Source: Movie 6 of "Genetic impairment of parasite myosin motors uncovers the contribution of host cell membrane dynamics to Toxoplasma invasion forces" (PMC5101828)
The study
The authors film live Toxoplasma gondii tachyzoites, the invasive stage of the parasite, meeting cultured non-phagocytic mammalian cells. They compare parasites with and without particular myosin motors while following the host cell's plasma membrane and cortical actin.

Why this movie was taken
It follows host actin during the encounter between a tachyzoite lacking myosin A (ΔMyoA) and a human U2OS osteosarcoma cell. The host cell transiently expresses LifeAct-GFP, a peptide that binds filamentous actin (F-actin); the parasite is seen in transmitted light (DIC). Layout, judged from the frames: left, the LifeAct-GFP signal alone in greyscale; right, the same field with LifeAct-GFP in green over DIC. Spinning-disk confocal imaging. The printed clock (min:s) runs from 00:00 to 15:51 over 469 frames, so about 2 s per frame if evenly spaced. Scale bar 5 µm.

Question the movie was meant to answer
Does host cell F-actin change near the parasite during their interaction, and if so, where and when, relative to what the parasite does?

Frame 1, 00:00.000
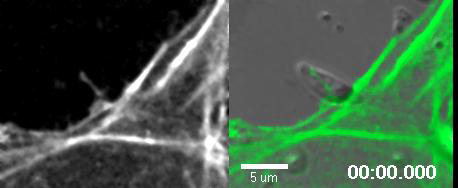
Two cells meet here, each with its own actin machinery. The U2OS cell carries peripheral stress fibres, contractile bundles of F-actin and myosin II, over a finer cortical meshwork, and LifeAct-GFP reports both. The *Toxoplasma* tachyzoite normally supplies the force for its own entry. Myosin A, anchored beneath its plasma membrane, drives parasite actin and the linked adhesins rearward, pulling it through a tight junction with the host membrane into a forming vacuole. Without MyoA, other work shows invasion drops to about a quarter but is not abolished (PMC3954763), so the movie asks whether host F-actin responds at the contact, and whether it does so before, during or after any parasite movement.

At the start, the tachyzoite, about 7 µm long, is still largely or wholly outside, with one end against the host margin where a thick stress fibre borders the cell. The host already extends a thin F-actin process along the parasite, rising from a small, moderately bright actin-rich patch at the contact. This could be an early response, or a filopodium or retraction fibre that was there beforehand; one frame cannot tell. I see no clear actin ring or body constriction that would mark entry, and DIC does not establish which end is apical. A cluster of small rounded bodies farther along the edge, only 2 to 3 µm across in all, is too small to be called a tachyzoite.

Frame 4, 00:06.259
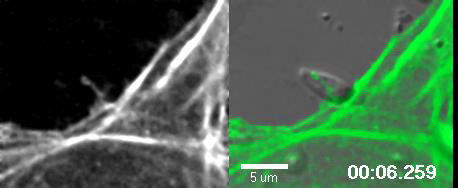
The tachyzoite is already turning, while the host has not yet visibly responded. One end stays against the host margin, but the free end swings about 0.7 µm in six seconds, in the same direction from frame to frame, while nearby debris and host vesicles hold still. The body neither shortens nor narrows, so there is no sign of entry. Other work shows that still tachyzoites often make a pivoting 'impulse' just before they enter (PMC4316648). This could be such a move made without MyoA, but the parasite could equally be swinging passively about its attached end.

The host's thin F-actin process persists along the parasite. Its tip bends slightly and the actin at its base changes shape from frame to frame, with no sustained gain in LifeAct-GFP. This probably reflects ordinary filament turnover and a flexible protrusion moving slightly in and out of the confocal plane. The neighbouring stress fibres keep their arrangement, so the host shows no new actin recruitment at the contact yet, and this interval serves as its baseline.

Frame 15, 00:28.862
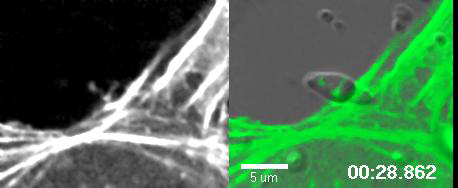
The tachyzoite goes on pivoting about its attached end. Its free end swings about 1 µm further, mostly before 00:16, until the body lies more obliquely against the host margin than it did at the start. The focal plane moves away at about 00:08 and back at 00:16, but the swing began before that and runs smoothly through it, so it is not just refocusing. Contact with a flexible host edge, or weak residual parasite motility, could each produce it.

A small rounded profile now stands out just inside the host margin, continuous with the parasite's attached end and separated from it by a narrowing. It was faintly present before the focus moved and clear in the shifted plane. It may be a parasite tip already through a tight junction, which would weaken my earlier view that nothing suggested entry, but a host bleb or vesicle would look similar.

Beside the parasite, the host's F-actin process now shows a second arm, forking from a bright node. Both persist through several frames, but the arm appears as focus returns at 00:16, and stress fibres throughout the cell brighten then and again at 00:28. So this is local actin structure at the contact, without firm evidence of new recruitment.

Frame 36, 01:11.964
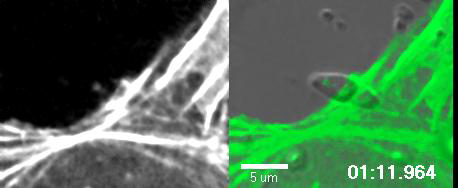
The parasite now appears to be entering the host, slowly. Its outer part shortens by roughly 0.7 µm while the rounded profile inside the host margin lengthens by a similar amount, and the narrowing between them stays at the host edge. That is how a body threading through a fixed tight junction should behave, so the bleb or vesicle I allowed for earlier is now less likely. At about 1 µm per minute, this is far slower than normal invasion, which usually finishes within about half a minute. A weak substitute motor, host forces, or both could be moving it.

Host F-actin also changes. From about 00:50, LifeAct-GFP strengthens on one flank of the neck, and by 01:12 a bright band lies across it, while the main stress fibres look stable. The outer actin spot shifts inward with the parasite, as if attached to it. This local gain accompanies the advance, but whether the actin pushes, clamps, or is merely gathered there remains open.

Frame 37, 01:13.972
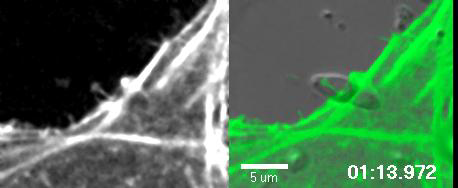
The tachyzoite probably did not move in these two seconds, but this plane gives stronger evidence that part of it lies inside the host. The inner profile now coincides with a rounded gap in LifeAct-GFP just behind the margin, as expected if the parasite, which carries no LifeAct, displaces host cytoplasm and actin. A host bleb would normally contain the reporter, so that reading weakens further, although a vesicle could also leave a gap. The outer portion keeps its length.

Host F-actin is dense on both sides of the neck, with a compact bright knob on one flank, but no complete ring is resolved. Stress fibres changed appearance across the whole cell at once, which means the focus shifted, so neither the gap nor the knob's shape can be dated to this moment. The earlier brightening on that flank is safer: it rose gradually over some 30 seconds in one focal plane, while LifeAct-GFP elsewhere in the cell stayed level. The thin process beside the parasite persists.

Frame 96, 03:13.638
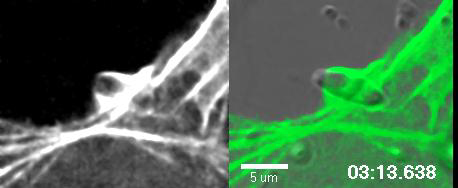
The host is now wrapping the parasite in F-actin-rich protrusions, more than the parasite is moving inward. The flank knob grows into a pointed projection by 01:48 and curls by 02:14, while actin spreads outward on the opposite flank. After about 02:33 the two arms advance faster, reaching about 2.5 µm beyond the original knob, until by 03:14 they form a collar around most of the outer body. The tachyzoite's free end barely moves and still protrudes from it. The dark space inside the collar is probably the parasite, which carries no LifeAct.

The host also builds F-actin around the part already inside. Short spurs leave both sides of the neck from about 01:36, lengthen along the inner profile and meet around its tip by 02:08, making a cup joined to the actin at the neck. By about 03:00 the cup is thin and patchy. Growth from the neck along the parasite is not easily explained by focus, though the later fading could be.

The outer arms resemble ruffling or macropinocytosis, where Arp2/3-driven branched actin typically pushes membrane outward, though the frames show neither Arp2/3 nor membrane. It could instead be a host response to a stalled entry.

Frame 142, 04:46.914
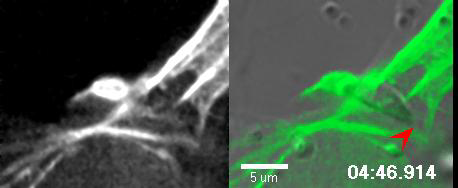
The host completes its actin enclosure, and the tachyzoite then moves inward. By about 04:00 the two arms meet over the exposed end, turning the collar into what looks, in this plane, like a closed F-actin pocket. Its dark interior narrows to a thin slit by 04:47. Meanwhile the parasite's inner end, which gains only about half a micrometre up to 04:16, then advances about 3 µm deeper, fastest after 04:30 (arrowhead). At 6 µm per minute or more, this is much quicker than the earlier creep.

Closure therefore precedes the main advance. Actin polymerisation or myosin II contraction could be squeezing the parasite forward, but a residual parasite motor could equally pull it out and let the pocket collapse behind it. Narrowing and movement overlap too closely to decide. Stop-and-go entry, with stalls of seconds to minutes, is in any case usual for parasites lacking MyoA (PMC3954763).

The inner body broadens into a lens as it advances, and its curved leading boundary in DIC is probably the parasite's own edge with the vacuole membrane close against it. The pocket's outer tip also grows a thin F-actin tail. Cell-wide stress-fibre dimming probably reflects focus drift, which would not explain this local sequence.

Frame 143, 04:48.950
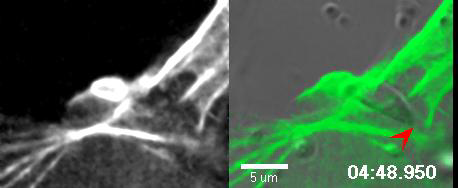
The tachyzoite's inner end stays about where it was, beside the arrowhead, so any advance in these two seconds is too small to resolve. That does not show that the faster inward movement has ended.

The host keeps its F-actin pocket closed at the margin, with the thin tail still attached and a narrow dark slit inside its bright rim. Stress fibres sharpened throughout the cell at the same moment, which points to a focal shift, so the slit's slightly clearer outline is no sign of reopening. The part of the parasite now inside the host is nearly 6 µm long. A 7 µm cell would have only about a micrometre left to fill the neck or the inner end of the slit, so the rest of the slit probably holds fluid left as the body moved inward, unless the parasite is stretched.

Around the inner body the host shows only weak, mottled F-actin and no continuous bright coat, while the curved DIC boundary persists. In this plane, then, the strongest actin lies behind the parasite, at the pocket and entry site. That position is compatible with pushing from behind, but does not demonstrate force.

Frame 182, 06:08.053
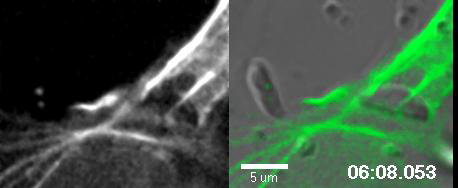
The tachyzoite finishes its inward move, and the host then dismantles much of the actin at the entry site. The inner end advances about 2 µm more, mostly before 05:15, and is nearly still from 05:29. The profile inside the host is now about 7 µm long, enough for the whole parasite, so internalisation is probably complete, though no membrane marker shows the vacuole sealing.

The pocket still has a slit at 05:01, collapses into a solid knot by 05:15, then shrinks to a thin, tapering F-actin remnant. Filament disassembly could explain this. Stress fibres dim too, so focus or bleaching may contribute, but neither easily explains the change in shape.

The internal profile is lens-shaped in DIC, and a stress fibre crosses it in projection, which makes its deeper part look like a separate dark body. The curved boundary is better read as the parasite's outline, with a vacuole fitting closely around it. LifeAct-GFP shows gaps there without a continuous coat.

A second tachyzoite enters the field and settles near the remnant's tip; its small fluorescent spots are unexplained, and the host shows no clear actin response to it yet.

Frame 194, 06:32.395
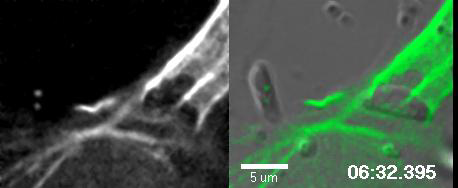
The tachyzoite is now at rest inside the host: neither end of the roughly 7 µm internal profile advances over these 24 seconds, so the rapid inward move is over. When the focus shifts at about 06:12, its boundary appears as a nearly closed lens about 3 µm wide. That is only slightly wider than the free tachyzoite nearby, which supports a vacuole fitting closely around the parasite.

The host keeps LifeAct-poor gaps around it, bordered by existing stress fibres, without assembling a continuous actin coat. Most stress fibres vanish in that shifted plane while part of the entry remnant stays visible, suggesting that the remnant lies at a different height from the main fibre layer. It looks thinner after refocusing but changes little from 06:16, so further disassembly is uncertain.

The second tachyzoite stays put, and the host shows no new actin response near it.

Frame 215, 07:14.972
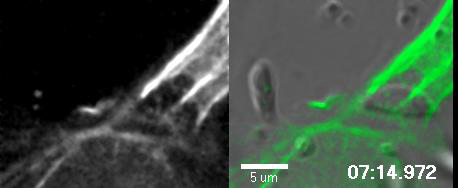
The internalised tachyzoite stays at rest for another 43 seconds. Neither end of its profile advances along the entry path, and its slight changes in outline are no larger than focus would explain.

The host keeps trimming the actin left at the entry site. The inner arm of the remnant fades gradually, leaving a shorter, weaker streak with its brightest part near the outer end. Net filament disassembly, probably with severing by proteins such as cofilin, would do this. However, the arc-shaped fibres below and the spots on the second tachyzoite dim as well, so bleaching or focus drift must account for part of it.

Around the parasite, LifeAct-GFP remains low and mottled, and the gap looks slightly more filled by the end. That could be fine cortical actin above or below the parasite coming into the plane; no continuous coat forms. The bordering stress fibres persist, so the host accommodates the parasite without a visible wholesale rearrangement. The second tachyzoite still elicits no clear local F-actin response.

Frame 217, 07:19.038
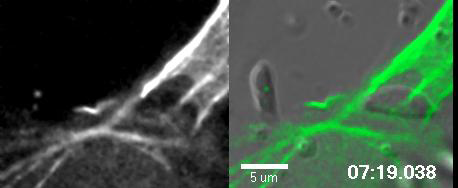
Neither cell visibly moves in these four seconds. The internalised tachyzoite keeps its position and outline, and the second one stays put without a clear host F-actin response. The host's stress fibres, entry remnant and even the spots on the second parasite dim together at 07:17 and recover by 07:19, which is a focal excursion rather than actin turnover.

This sharper plane allows a fair comparison with 06:32, because the arc-shaped fibres are now about as bright as they were then. The remnant's outer streak also returns to its earlier brightness, but its inner arm comes back at less than half. Uniform bleaching or focus would not single it out so easily, so the host has probably lost F-actin from that inner arm, while the dimming of the arcs and outer streak was mostly focus.

In this plane, the host shows a cleaner LifeAct-poor gap overlapping the parasite, still without a continuous coat. A band of F-actin links the thick marginal fibre to the arc fibres, running between the remnant and the parasite. It was faintly present before, so it could be cortex spanning the entry site, but its appearance cannot date any repair or sealing.

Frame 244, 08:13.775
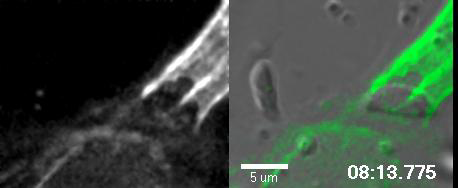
The internalised tachyzoite remains at rest, while the host's F-actin remnant at the entry site fades almost completely. Its inner arm is hard to see by 07:37, then the outer streak shortens, blurs and is nearly lost by 08:03. This gradual loss differs from the two-second focal excursion earlier, and outpaces the slower dimming of the fibres beside it. It would fit filament disassembly once the entry structure no longer has a load or a stimulus to maintain it.

The cortical band between remnant and parasite and the arc fibres also fade and blur together, while the marginal and inner stress fibres stay bright. Uniform bleaching would not produce that selectivity, but slow focus drift across fibres at different heights would, so their fading says little about turnover. Focus must contribute to the remnant's loss too; its disassembly is probable at most, and a full return on refocusing would refute it.

Around the parasite, F-actin stays mottled, with no continuous coat. The second tachyzoite stays put, still without a clear host response.

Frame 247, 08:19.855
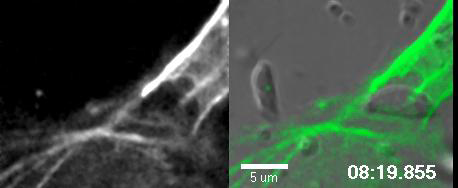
Neither cell visibly remodels in these six seconds. The internalised tachyzoite keeps its position and lens-shaped outline, and the second stays put. The host's arc fibres and marginal fibre blur further by 08:17, then return bright and sharp within one frame as an inner stress fibre dims. That exchange means the focal plane crossed fibres at different heights, since stress fibres could not rebuild so quickly.

The cortical band between marginal and arc fibres also returns, so its weakening was focus. The entry remnant, however, comes back only as a small, dim spot with a faint streak, at less than half its brightness of 07:19, although the neighbouring arcs are as bright as they were then. Some of its F-actin has therefore probably been dismantled, unless it now lies outside this plane.

Fine F-actin strands border the parasite's LifeAct-poor gap on its deeper side, but form no continuous coat. They resemble host cortex passing around the vacuole and cannot be dated to this moment.

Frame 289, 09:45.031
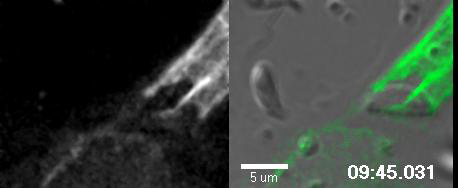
The internalised tachyzoite stays at rest: its lens-shaped profile neither advances nor changes length over these 85 seconds, so no second phase of movement follows entry.

Host F-actin beside the entry site fades steadily. The remnant is lost by about 08:48, the cortical band and arc fibres become faint and broken by 09:16, and none clearly recovers by 09:45. The marginal fibre also dims and resolves into thinner strands, while the inner stress fibre becomes more prominent. Slow focus drift probably explains much of this pattern, since uniform bleaching would not spare the inner fibre, but real disassembly of the arcs and remnant cannot be excluded.

In this plane, the inner fibre crosses the parasite's deeper half in projection, with a fine strand curving along the LifeAct-poor gap. The host fibre therefore probably passes above or below the vacuole, still without a continuous coat around it. The second tachyzoite stays put without a clear host response, and another probable parasite appears away from the host.

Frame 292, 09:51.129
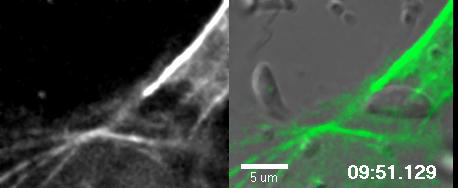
The host's arc and marginal fibres are still intact. Both return bright and sharp within about four seconds as the inner stress fibre fades from view, an exchange too fast for fibre rebuilding and best explained by the focal plane crossing the cell. My last note allowed for real disassembly of the arcs; their return makes that unlikely. The entry remnant does not reappear as a distinct streak in this plane, so its dismantling is better supported, although strands nearby could hide a weak residue.

The cortical band across the entry site also returns. A fan of fine F-actin strands spreads outward, fullest at 09:49 and fainter by 09:51, probably a thin, substrate-level host margin or retraction fibres. Some approach the second tachyzoite, but their appearance with refocusing is no evidence of a response to it.

The internalised tachyzoite stays at rest. Its LifeAct-poor gap persists in both planes, with only mottled actin on its deeper side, as expected for a vacuole spanning some depth without a continuous actin coat.

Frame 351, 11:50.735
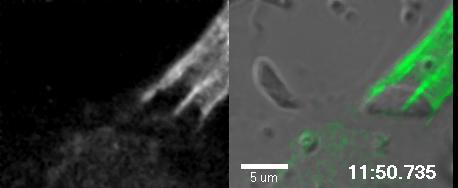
The host and its internalised tachyzoite appear settled, and the parasite has made no second move: both ends of its lens-shaped profile stay put for these two minutes, with no actin rebuilding at the entry site.

The host's outward fan, arc fibres and cortical band fade progressively and are almost lost by 11:50. Meanwhile the marginal fibre dims into a broader, stranded bundle, and inner stress fibres sharpen into tapered ends, one overlying the parasite's deeper half. This repeats the sequence before 09:45, which reversed on refocusing, so slow focus drift is again the likeliest explanation. Bleaching may add to the dimming but would not sharpen the inner fibres.

LifeAct-GFP stays low between the marginal and inner fibres, still without a continuous coat. The inner fibre probably passes above or below the vacuole.

The second tachyzoite's host-facing end shifts by about 1 µm, mostly by 10:31, perhaps a slight pivot or a focus effect. The host shows no local F-actin gain beside it.

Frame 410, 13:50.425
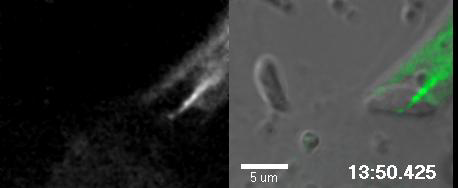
The internalised tachyzoite remains at rest, its lens-shaped profile neither advancing nor lengthening over these two minutes. Host F-actin around it looks different mainly because other layers of the cell come into view: the marginal fibre dims into a diffuse band while the inner fibre stays bright. Slow focus drift, with perhaps some bleaching, is again likelier than fibre disassembly, and the host edge stays in place in DIC.

At about 13:10 the host shows a thin F-actin arc along the parasite's outer edge, joining the tips of the marginal and inner fibres and nearly enclosing the LifeAct-poor gap. It weakens by 13:30 and is largely lost by 13:50. It is probably host cortex skirting the vacuole in one plane, although a brief, weak actin rim cannot be excluded. The inner fibre's tip appears about 0.7 µm longer, which could be growth or focus.

Between about 12:57 and 13:22 the second tachyzoite pivots by roughly 10°, swinging its host-facing end about 1 µm away from the entry site, with no local F-actin response. It then stays near that new angle.

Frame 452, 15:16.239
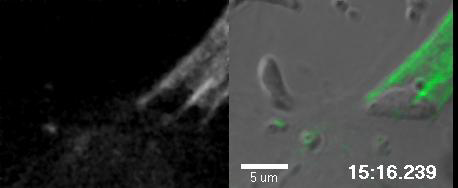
The internalised tachyzoite stays at rest, its profile about 7 µm long with both ends in place, so nothing suggests renewed movement or exit more than nine minutes after entry. The host's marginal fibre fades almost to haze by 15:01, then is brighter and sharper again by 15:16. The parasite outlines change in DIC over the same step, so refocusing explains this better than fibre rebuilding. The inner fibre loses its extra tip by 14:04, so the lengthening I noted was not sustained growth and was probably focus.

In the refocused plane, host fibres flank a clean LifeAct-poor gap overlapping the parasite. The thin arc that nearly enclosed it at 13:10 is absent, which gives no support to a lasting actin coat.

The second tachyzoite turns by less than 10°; its narrowed waist appears only with refocusing and is not evidence of entry. A fluorescent particle about 1 µm wide appears near it by 14:04 and persists, shifting slightly. It lies beyond the host's thick marginal fibre, but where the thin basal fan reached in lower planes, so it may sit on or beside that margin. It could be a shed LifeAct-containing fragment or autofluorescent debris, and it does not mark recruitment at a contact.

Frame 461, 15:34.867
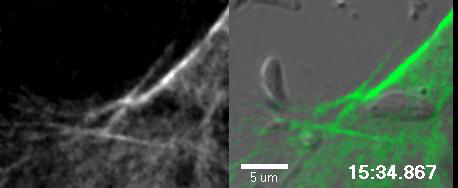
The host's margin-side actin network is still present more than nine minutes after entry. As focus sweeps through the cell, the marginal fibre sharpens by 15:18, then the arc fibres, fan and fine cortical meshwork return by 15:26, while the inner fibre gives way to a diffuse band. Fibres could not rebuild across the cell in ten seconds, so their earlier fading was not lasting disassembly.

A thin F-actin process, partly doubled, also appears outside the margin near the entry site, faint at 15:22 and about 8 µm long by 15:34. That is too fast for ordinary filopodial growth, so it was probably already there. Similar strands came faintly into view at 09:49, when the entry remnant was already missing, and it runs along much the same line as the outermost marginal fibre at the start. It is therefore more likely a low-lying edge or retraction fibre than a surviving piece of the entry structure.

The internalised tachyzoite stays at rest. Mottled actin now overlaps its deeper half, probably cortex above or below the vacuole, without a continuous coat. The second tachyzoite turns slightly, by about 10°, as the focus moves; its waist fades on refocusing, and fan strands near it show no clear contact response.

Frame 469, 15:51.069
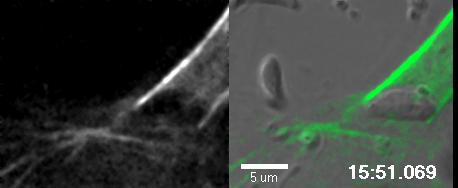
The tachyzoite ends the movie at rest inside the host, its lens-shaped profile unmoved and overlapping a LifeAct-poor gap that persists without a continuous actin coat. The host's fibres dim together at 15:36, then the marginal and inner fibres return sharp by 15:40 and stay so, while the fine meshwork recedes. That is another change of focal level, not remodelling. The thin process outside the margin disappears in the same step, as expected of an edge fibre lying at a different height. The second tachyzoite keeps its slightly turned position without a clear host response.

Across the movie, then, host F-actin does respond locally: it builds around the slowly entering parasite, closes over its exposed end before the main inward advance, and shrinks as that movement ends. The remnant goes on fading over the next two minutes or so. This order fits host actin helping a parasite that lacks MyoA to enter, but without force measurements or actin inhibition it cannot separate host pushing from a residual parasite motor.

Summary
A tachyzoite normally enters by pulling itself through a tight junction with its own MyoA motor; here that motor is missing, and the host's actin cortex becomes conspicuously active. The parasite starts with one end against the U2OS margin, where a thin F-actin process already stands (00:00), and pivots about that end until about 00:16. From about 00:28 to 01:12 its leading end appears to creep inward through a narrowing, at roughly 1 µm per minute, as LifeAct-GFP strengthens on the flanks. The host then builds F-actin on both sides of the margin: a cup around the inner tip by 02:08, and arms that form a collar around the outer body by 03:14, while the parasite's free end barely moves. The arms close by about 04:00. The parasite then advances about 3 µm between 04:16 and 04:47, and about 2 µm more before stopping near 05:29. The pocket collapses to a knot by 05:15 and a thin remnant by 06:08, which largely disappears by 08:20. Afterwards the parasite rests beside persistent stress fibres; most later fibre changes follow focus.

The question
Yes: host F-actin changes locally, at the entry site and around both the inner tip and the still-exposed body. It builds during slow, partial entry, encloses the free end before the main inward advance, and shrinks as that advance ends. The 03:14 frame shows the collar; 04:00 to 04:47 shows closure followed by movement; 07:15 shows only a remnant outside the margin, with the parasite inside.

The movie answers where and when fairly clearly, but the earliest onset only partly, because actin was present at 00:00 and focus moved between 00:08 and 00:16 and again at 00:28. The flank brightening from about 00:50 came in a steady plane. The movie does not show that actin pushes the parasite, or that losing MyoA causes the response, since no control appears here.

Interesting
First, the parasite stalls partway, then moves several times faster after the pocket closes. Closure could trap and squeeze it, or a residual motor could engage late. Parasites lacking MyoA often enter in a stop-and-go fashion (PMC3954763), so the stall alone does not point to the host. The order is fairly secure in this plane, the cause is not. Adding an Arp2/3 or myosin II inhibitor to the host, and separately depleting other parasite myosins, would test this.

Second, the collapsing pocket leaves a tapered F-actin tail outside the margin. It could mark membrane pinched off or twisted behind the parasite; a companion film of the same mutant with a membrane marker shows a similar tail on the closed cup. The tail then loses F-actin, inner part first, even when neighbouring fibres are equally bright. A membrane marker with z-stacks would show whether it is sealed, and whether membrane outlasts the actin.

Third, a second tachyzoite stays near the host edge for over nine minutes, pivoting a little, without a clear F-actin response. Proximity alone may be insufficient, with secretion or a junction required; true contact is uncertain. Labelling the junction protein RON2 or RON4 while imaging many contacts would test this.

